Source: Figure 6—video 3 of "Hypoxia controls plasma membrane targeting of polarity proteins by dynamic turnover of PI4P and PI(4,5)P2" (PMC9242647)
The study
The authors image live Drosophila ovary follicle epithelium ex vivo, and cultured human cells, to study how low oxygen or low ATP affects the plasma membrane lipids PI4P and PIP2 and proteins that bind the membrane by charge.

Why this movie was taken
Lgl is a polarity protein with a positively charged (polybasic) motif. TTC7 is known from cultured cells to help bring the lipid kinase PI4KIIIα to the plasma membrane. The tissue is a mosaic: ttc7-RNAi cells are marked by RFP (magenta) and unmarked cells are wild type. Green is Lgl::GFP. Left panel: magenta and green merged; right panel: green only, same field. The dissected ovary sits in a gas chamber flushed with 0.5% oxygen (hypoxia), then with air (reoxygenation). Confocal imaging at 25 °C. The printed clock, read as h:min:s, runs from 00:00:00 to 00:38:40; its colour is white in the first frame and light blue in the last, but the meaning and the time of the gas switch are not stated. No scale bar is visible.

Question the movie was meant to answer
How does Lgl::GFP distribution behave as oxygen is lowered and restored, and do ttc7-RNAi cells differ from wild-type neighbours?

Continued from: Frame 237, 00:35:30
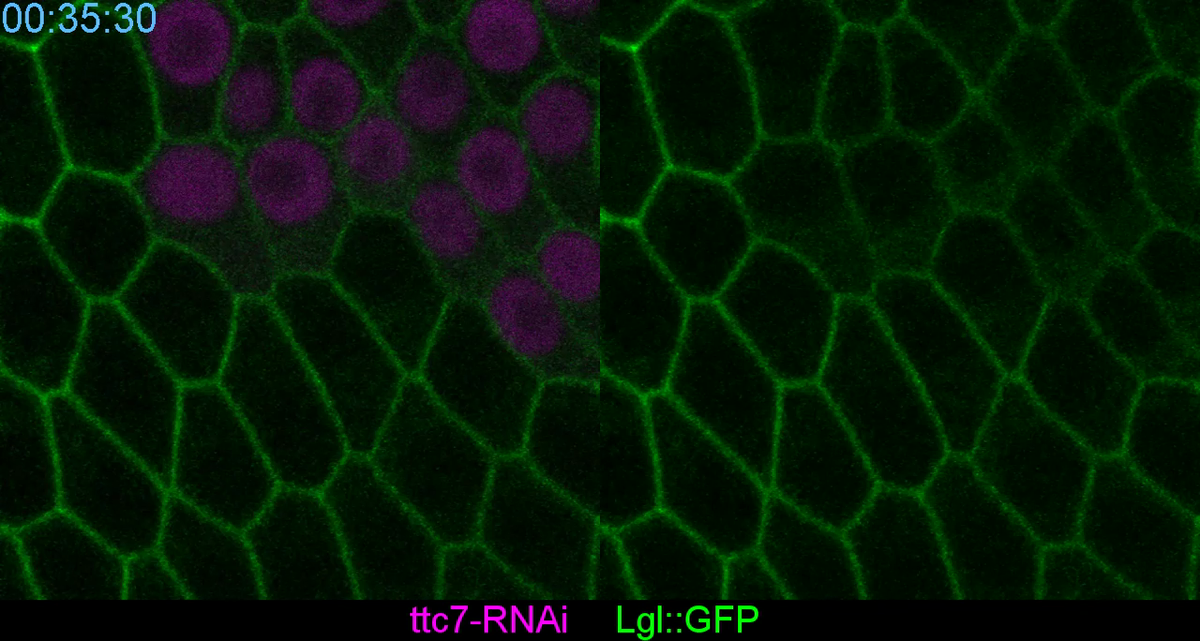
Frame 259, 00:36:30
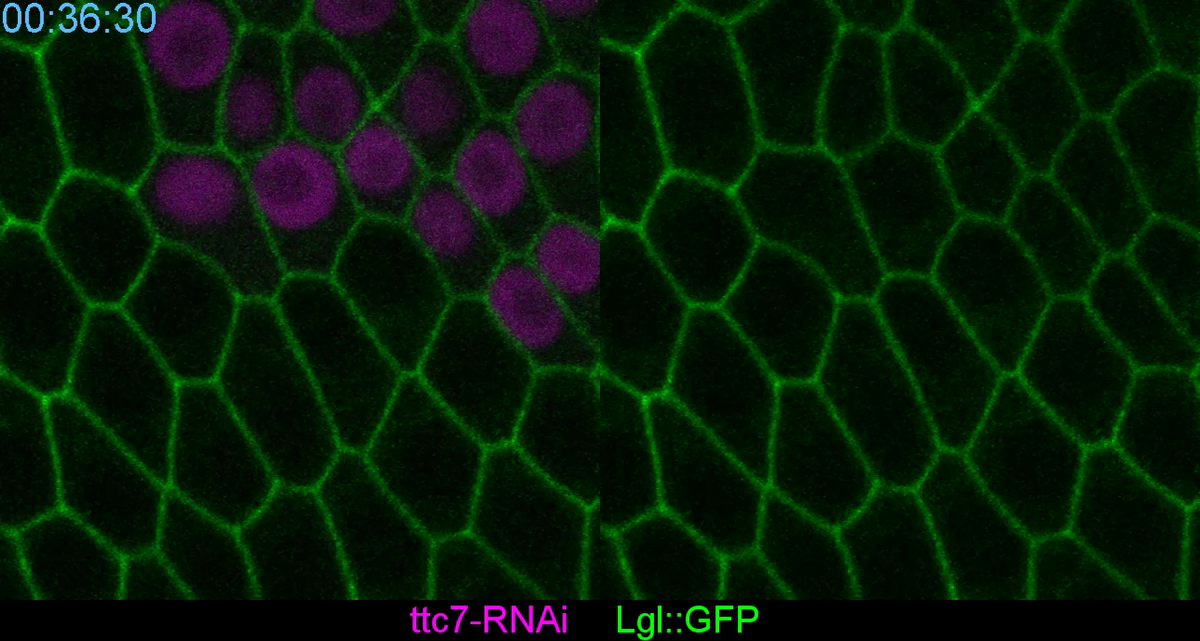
The ttc7-RNAi cells now catch up, drawing Lgl out of the cytosol and back onto continuous lateral membranes. Lgl::GFP outlines inside the clone sharpen steadily from 35:40, and by about 36:20 the gaps have closed even in the cells along the wild-type edge, which were the last to recover. Their cytosolic haze thins as the borders strengthen, again pointing to recapture of the released pool. Wild-type borders also strengthen over this minute, by about a quarter, but clone borders gain roughly three quarters, so the clone's rise is not just a general brightening.

At matched stages of recovery, the clone runs about 40 to 45 seconds behind wild-type cells, and the delay remains when position in the field is taken into account. Having lost Lgl earlier and regained it later, these cells behave as expected if less PI4KIIIα reaches the membrane and PI4P, then PIP2, is rebuilt more slowly. Residual TTC7 or other lipid kinases probably suffice once ATP returns. Clone borders remain about a third weaker than wild-type ones and a trace of haze persists in the large edge cells, so recapture may not be quite finished.

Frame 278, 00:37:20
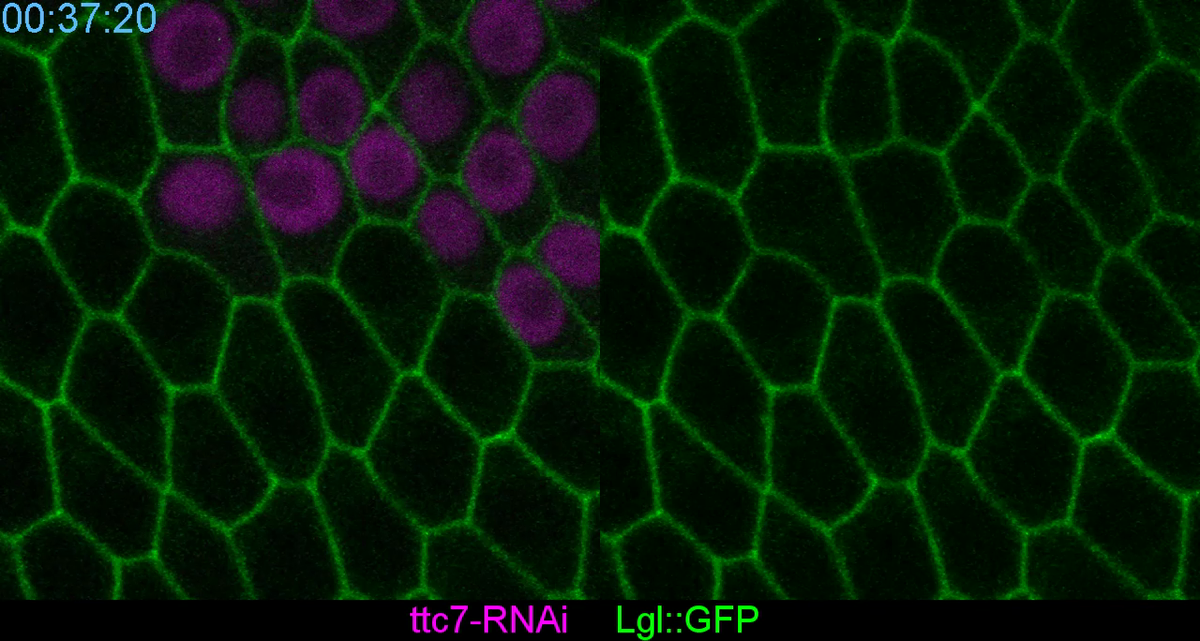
The follicle cells settle into a recovered state, with Lgl held on the lateral membranes in both genotypes. Lgl::GFP borders gain another five to eight per cent early in these 50 seconds and then level off. Wild-type borders stay continuous around dark interiors, so rapid recapture is over. Probably PI4P and PIP2 synthesis again balances their turnover.

The ttc7-RNAi cells also keep complete outlines, but borders within the clone remain about 30% weaker than wild-type ones, and the large edge cells keep a trace of cytosolic haze. The deficit is therefore closing slowly, if at all. It is also larger than the roughly one-sixth difference present before Lgl came off, so unfinished recovery cannot be dismissed. Alternatively, reduced PI4KIIIα delivery could leave these membranes with less charge even when ATP is available, or a changed focal depth could exaggerate the difference. The cells keep their neighbours and arrangement, so the loss and return of Lgl has not visibly disrupted the epithelium on this timescale.

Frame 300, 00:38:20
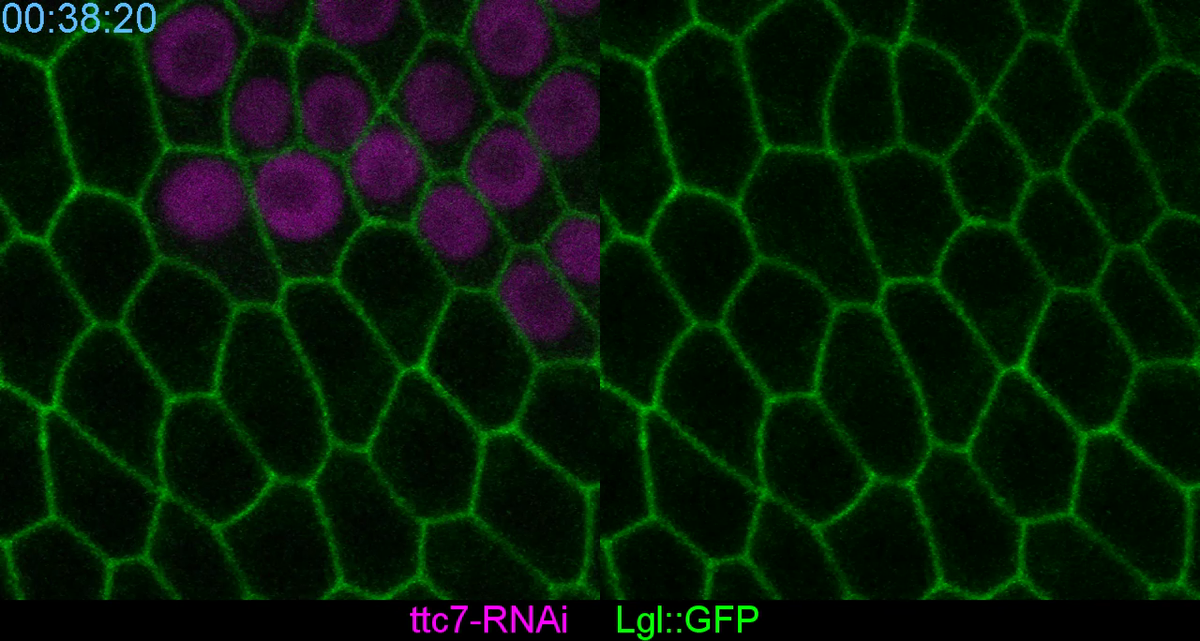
The follicle cells keep Lgl on their lateral membranes through this last minute, with no change beyond frame-to-frame noise and a slight drift of the tissue. Lgl::GFP outlines stay continuous around dark interiors in wild-type and ttc7-RNAi cells alike, so the recaptured state is stable for about two minutes after the clone closed its borders. Probably ATP supply now sustains PI4P and PIP2 turnover again, keeping the inner leaflet negatively charged.

Borders inside the clone remain about 30% weaker than wild-type ones and do not clearly gain on them. That plateau favours a lower steady level of Lgl binding, as expected if less PI4KIIIα reaches the membrane, although very slow recapture is still possible because the deficit was only about a sixth before release. The firmer effect of TTC7 loss here is on timing: earlier detachment and later recovery. This is one clone, and neither ATP nor the lipids were imaged.

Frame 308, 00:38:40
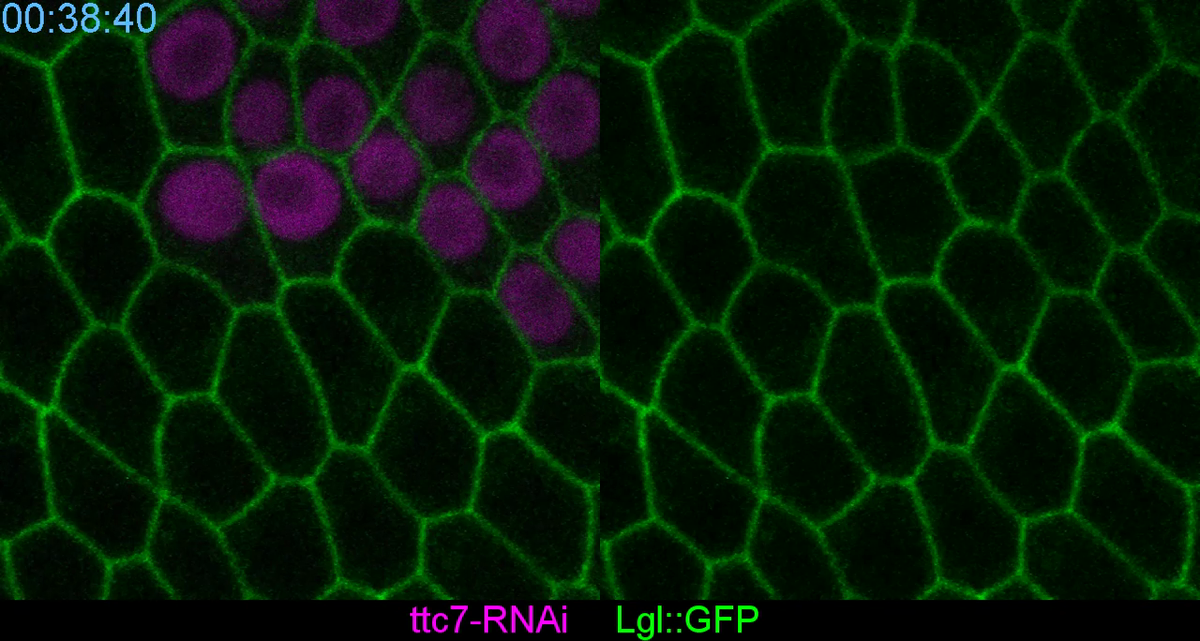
The follicle cells do not visibly change in these last 20 seconds: Lgl stays on continuous lateral membranes in both genotypes, with cell interiors still dark, and small brightness differences are within frame-to-frame noise. The movie therefore ends with Lgl's attachment restored and holding, probably because renewed ATP again lets PI4P and PIP2 synthesis match their turnover.

Lgl::GFP borders within the ttc7-RNAi clone remain about 30% weaker than wild-type ones, a larger gap than the sixth or so at the start. That is consistent with a lower steady level of binding, though incomplete recapture or focal depth could contribute. Over the whole movie, both genotypes released Lgl into the cytosol and recaptured it within minutes, and the clone let go earlier and recovered later. That pattern fits TTC7 helping to supply lipid charge at the membrane without being strictly required, at least at this level of knockdown; the lipids themselves were not imaged.

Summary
Lgl's positively charged motif holds it on the lateral membrane of follicle cells, where PI4P and PIP2 supply much of the inner leaflet's negative charge. ATP is needed to remake these lipids, and TTC7 helps bring one of their kinases, PI4KIIIα, to the membrane. Lgl stayed on continuous outlines in both genotypes, weakening slightly from about 8 minutes. Loss then accelerated: borders reached half their strength at about 16:10 in the ttc7-RNAi clone and 17:30 in wild type, were undetectable in the clone by 21 minutes, and were gone from wild type by about 26. Released Lgl filled the cytosol without moving into the nuclei. It began rebinding at about 33:10 in wild-type cells on one side of the field. Wild-type outlines were continuous by 35:30 and clone outlines by about 36:20–36:30, then held to 38:40. Recapture within minutes shows that displaced Lgl remained usable. The likely cause is falling, then returning, ATP that lowers and rebuilds membrane charge, though neither ATP nor the lipids were imaged.

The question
Lgl leaves the plasma membrane and later returns to it, and the movie shows this clearly: membrane-bound at 00:00, cytosolic from about 26 to 33 minutes, membrane-bound again by 36:30. Linking this to oxygen depends on the described gas treatment, because the switch is unlabelled. The clock turns light blue at 30:00, as the frame interval shortens from one minute to ten seconds, and companion movies do the same before recovery, so this probably marks reoxygenation.

The genotype difference is answered for this clone. At matched fractional loss, ttc7-RNAi borders led wild type by about 1.4 to 2 minutes, and at matched recovery they lagged by about 40 to 45 seconds; both differences remain after allowing for position. Clone borders were about one sixth weaker than wild type at the start and about 30% weaker at the end. However, this is one clone at one side of the field, recovery also varied with position, and some clone cells began rebinding before distant wild-type cells.

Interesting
1. Nuclear RFP left the clone's nuclei reversibly. From about 8 minutes it fell there while rising in clone cytoplasm, and it refilled nuclei after 33:30, so bleaching cannot be the main cause. In clone cells its loss preceded Lgl's by two to three minutes and its return preceded Lgl's by about 40 seconds. If the marker depends on nuclear import, it may be reporting cell energy. The movement is clear; the energy reading is a guess. Test with an ATP sensor beside a known import reporter.

2. Lipid loss may not have to be complete for Lgl to let go. In two companion movies of wild-type epithelium, Lgl turned cytosolic while the PI4P or PIP2 sensor was still on the membrane, and returned after it. Lgl may need more charge than the sensors need lipid, or something besides these lipids may act. Sensor affinity and expression could also explain the order. Test with sensors of graded affinity and a general surface-charge probe in ttc7-RNAi mosaics.

3. Recovery swept from cell to cell and crossed the wild-type field in about 1.5 minutes. A typical wild-type border rebuilt in about 1.5 minutes but took about seven to be lost. Oxygen may arrive as a front and each cell recharge quickly. The front is clear, its cause uncertain. Image oxygen, ATP and PI4P/PIP2 sensors together while reversing gas flow.

